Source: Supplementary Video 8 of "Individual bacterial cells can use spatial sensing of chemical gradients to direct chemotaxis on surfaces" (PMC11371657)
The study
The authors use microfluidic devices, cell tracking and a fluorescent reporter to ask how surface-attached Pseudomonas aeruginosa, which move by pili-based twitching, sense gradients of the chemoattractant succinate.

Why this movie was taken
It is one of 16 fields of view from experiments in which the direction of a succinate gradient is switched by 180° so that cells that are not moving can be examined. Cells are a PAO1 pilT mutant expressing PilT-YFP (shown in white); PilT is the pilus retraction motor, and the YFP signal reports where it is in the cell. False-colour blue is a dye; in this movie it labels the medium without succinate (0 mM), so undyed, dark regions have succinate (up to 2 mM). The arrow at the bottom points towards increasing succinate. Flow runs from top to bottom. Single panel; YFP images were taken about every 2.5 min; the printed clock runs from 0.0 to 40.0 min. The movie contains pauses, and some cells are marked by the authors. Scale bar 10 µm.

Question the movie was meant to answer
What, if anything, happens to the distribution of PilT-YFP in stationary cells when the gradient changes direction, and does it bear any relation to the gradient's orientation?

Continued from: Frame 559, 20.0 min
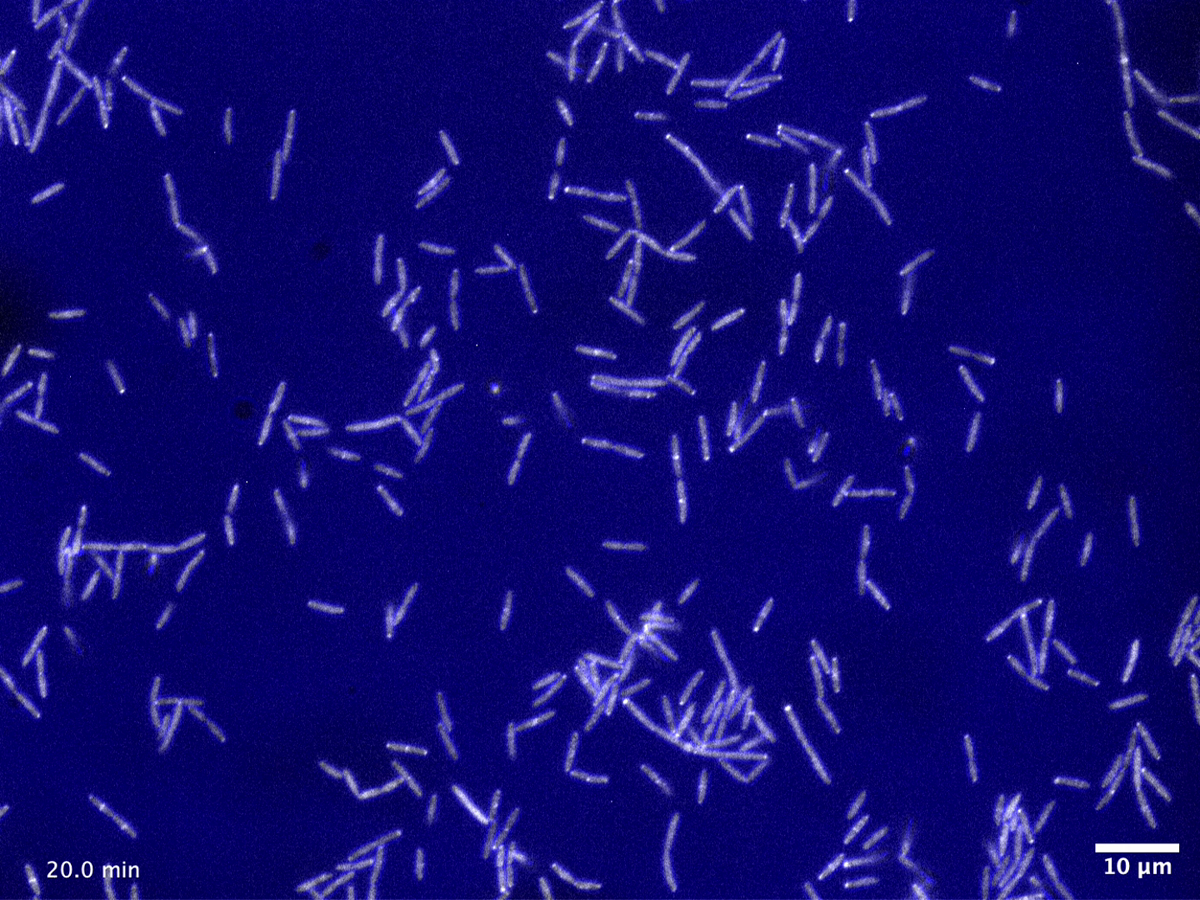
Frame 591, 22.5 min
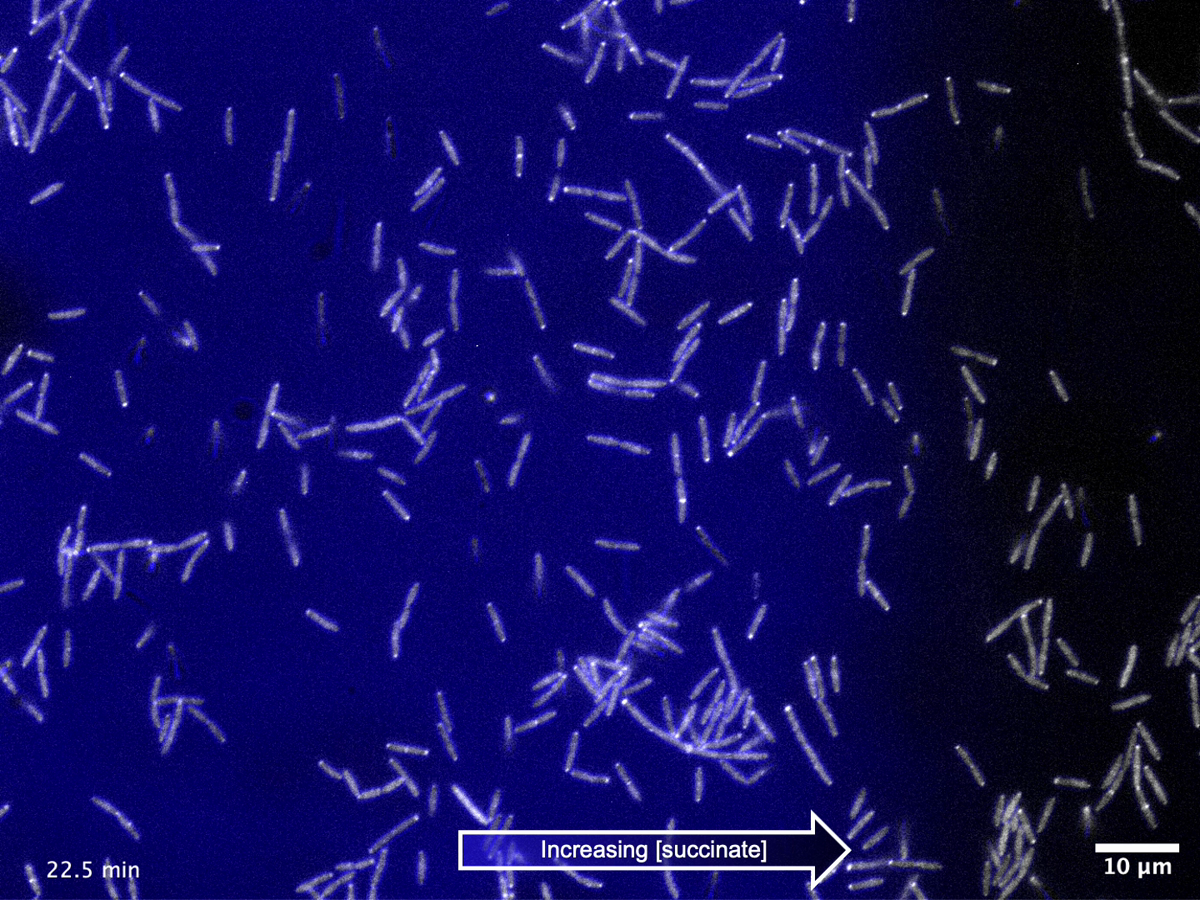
The reversed gradient is now established: succinate-rich medium occupies the formerly poor side, giving its cells a rise in concentration, while cells on the opposite side are in succinate-free medium. Rods where the dye fades should sense the strongest reversed difference along their bodies, though the boundary may still be settling.

PilT-YFP hasn't reorganised wholesale, but the first repolarisation has begun. The marked unipolar rod near the old boundary has hardly moved, yet a focus has appeared at its pole facing the new succinate stream, rising from body level to nearly twice the body, while the old pole remains the brighter of the two. PilT is therefore probably recruited to the second pole before the first gives it up, making the cell briefly bipolar. Other foci outlast the switch so far: the long stationary rod bordering the crowded patch keeps its bright upstream pole, which now faces slightly away from succinate, and a short rod nearby also keeps its focus at the lower-succinate pole. Some foci look clearer, partly because dye haze has lifted.

Elsewhere, one V-shaped pair straightens end to end and another separates, while new, often faint rods appear, probably delivered or loosened by the flow change.

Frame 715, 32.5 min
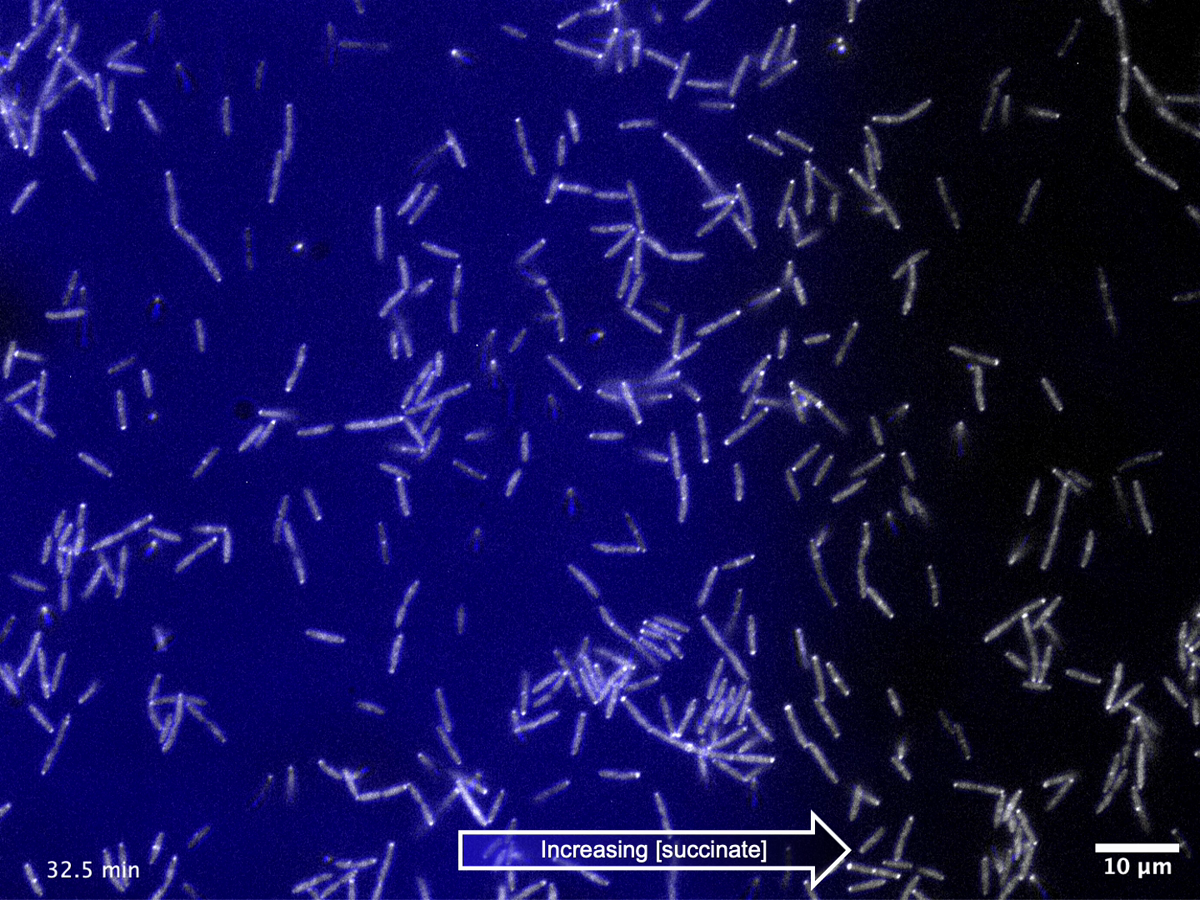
Stationary cells now repolarise. In the marked rod that had just become bipolar, the pole facing the new succinate stream is the brighter by 25 min, at about 1.6 times the old pole, with hardly any movement of the cell between 20 and 25 min. Only afterwards does it slide, nearly 3 µm by 30 min, towards succinate and against the flow with the new bright pole leading. Flow drag can't explain that, whereas pili pulling at the repolarised end can. The marked bipolar rod also tips over: its two foci are nearly matched until 25 min, then the succinate-facing one is about twice the other by 27.5 to 30 min as the cell slides about 3 µm that way. The not-assignable rod gains a weaker focus at its succinate-facing pole.

The boundary is still settling, advancing about 10 µm into the dyed zone by 27.5 min. Yet the dye, if it mirrors succinate, shows that the bipolar rod lost nearly all of its succinate while the first rod ends near its starting concentration with the slope reversed. A shared response to rise or fall is therefore less likely than comparison of the two poles.

The population leans the same way modestly: from 27.5 to 32.5 min dominant poles face the new succinate in 13 to 15 separable rods against 7 to 9. It is no wholesale flip, and the long rod beside the patch keeps its old upstream focus even as it kinks at mid-length. Two marked cells can't be followed cleanly: a nonpolar rod moved between images, and a pair of long rods blurs.

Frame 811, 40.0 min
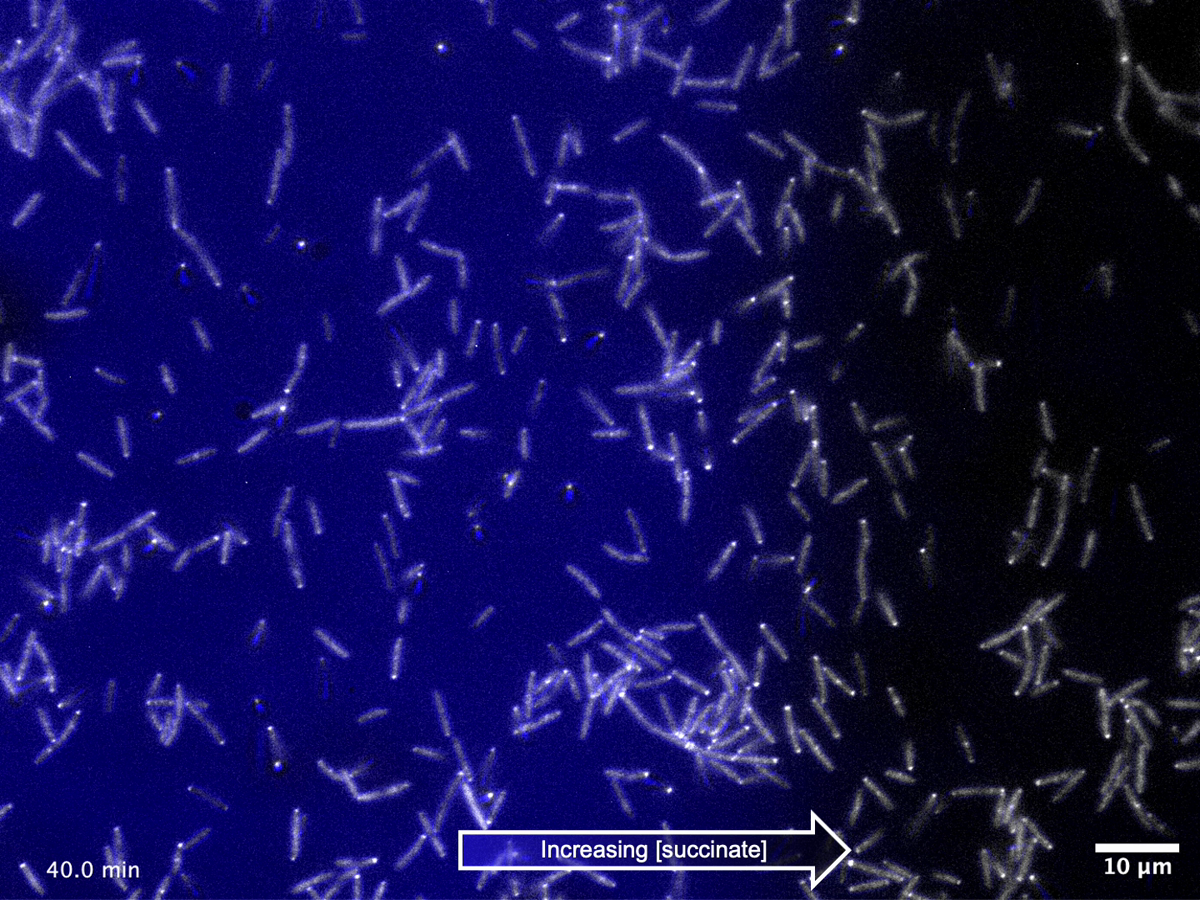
The reversed gradient is now nearly steady: the dye edge barely moves. Over these 7.5 min, cells beside it experience mainly the spatial difference rather than a changing concentration, making this the cleaner test. Repolarisation continues in single cells but stays incomplete. One marked rod that began nonpolar builds a focus at its succinate-facing pole by 35 min, about one and a half times the other end, while holding its place to within about 1 µm. A marked unipolar rod farther into the dyed side now has foci at both poles, the one slightly nearer succinate being the brighter, though it is sliding downstream and touches a neighbour, so I trust it less.

Across the population the lean towards succinate is not maintained: by 35 min dominant poles face either way about equally. The last two images are blurred, which hides weak foci, but that doesn't explain 35 min; movement of cells may dilute a polarity bias.

The long rod just beyond the crowded patch shows the other outcome. Its bright upstream pole lasts to 40 min, slightly on the low-succinate side, but the rod has probably divided at its mid-length kink: a downstream daughter separates and comes to lie alongside. The upstream daughter keeps the old-pole focus and also gains one at the new pole, so division can add a second focus whatever the gradient. Nearby, the packed rods in the patch splay apart and a curved chain separates.

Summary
Surface-attached *P. aeruginosa* rods gather PilT, the motor that retracts type IV pili, at one or both poles. The pole with active pili can pull the cell forward, so PilT placement is a plausible readout of intended direction. From 0 to 17.5 min the gradient was steady (the 5.0 min image repeats 2.5 min). Cells were nonpolar, unipolar or bipolar, and dominant poles leaned modestly towards succinate. Most cells stayed put; a few slid with the bright pole leading, some up-gradient. At 17.5 min the authors marked seven test cells with their initial polarity. At 20 min nearly the whole field was succinate-free, and these cells' foci were not wiped. By 22.5 min the gradient was reversed; the boundary moved until about 27.5 min, then steadied. Between 22.5 and 35 min individual cells moved PilT towards the new succinate side, while other foci persisted. Division probably continued.

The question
Yes, in some cells. One nearly stationary unipolar rod gained a focus at its newly succinate-facing pole by 22.5 min, became bipolar, favoured that pole by 25 min, and only then slid up-gradient against the flow. A bipolar rod tipped the same way by 27.5 min, and a nonpolar one by 35 min. Two more marked cells changed more weakly; two could not be followed cleanly. Repolarisation before movement, and in the same direction whether the cell lost most of its succinate or ended near its starting level, supports comparison of the two poles more than a memory of rising or falling concentration. The population lean also reversed, from roughly 2:1 towards the old succinate side to nearly 2:1 towards the new one at 27.5 to 32.5 min, though it faded by 35 min. It reverses in two other fields as well, including one where dye marks the succinate-rich stream, so dye haze isn't the cause. The limits are that the marked cells were selected for repolarising, the dye is only a proxy for succinate, and many cells did not flip. All fields need blind scoring, including unchanged cells.

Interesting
First, a rod beside the crowded patch has a sharp, PilT-bright upstream pole and a blurred downstream body at 0 and 2.5 min, but lies flat by 7.5 min. Its focus then outlasts the switch. Surface contact may recruit PilT, or PilT-rich poles may attach better, and a held pole might resist the chemical cue. I am moderately sure of the settling, not the cause, because only the attached pole was in focus. Three-dimensional imaging with labelled pili at varied flow would test it.

Second, some long rods carry mid-cell spots. One in the succinate-rich stream was replaced by a half-length rod with a focus at the new end, and the patch-side rod probably divided after 30 min, its upstream daughter then holding foci at both poles. PilT may mark future poles before separation, so division could reset polarity and be mistaken for repolarisation. Confidence is moderate; a membrane or FtsZ label would help.

Third, the change seems to pass through a bipolar state, with a new focus before the old one fades. Recruitment to the new pole may come first, with release later. This rests on one clear cell at 2.5 min intervals, so confidence is low to moderate; faster imaging of paired poles would test it.

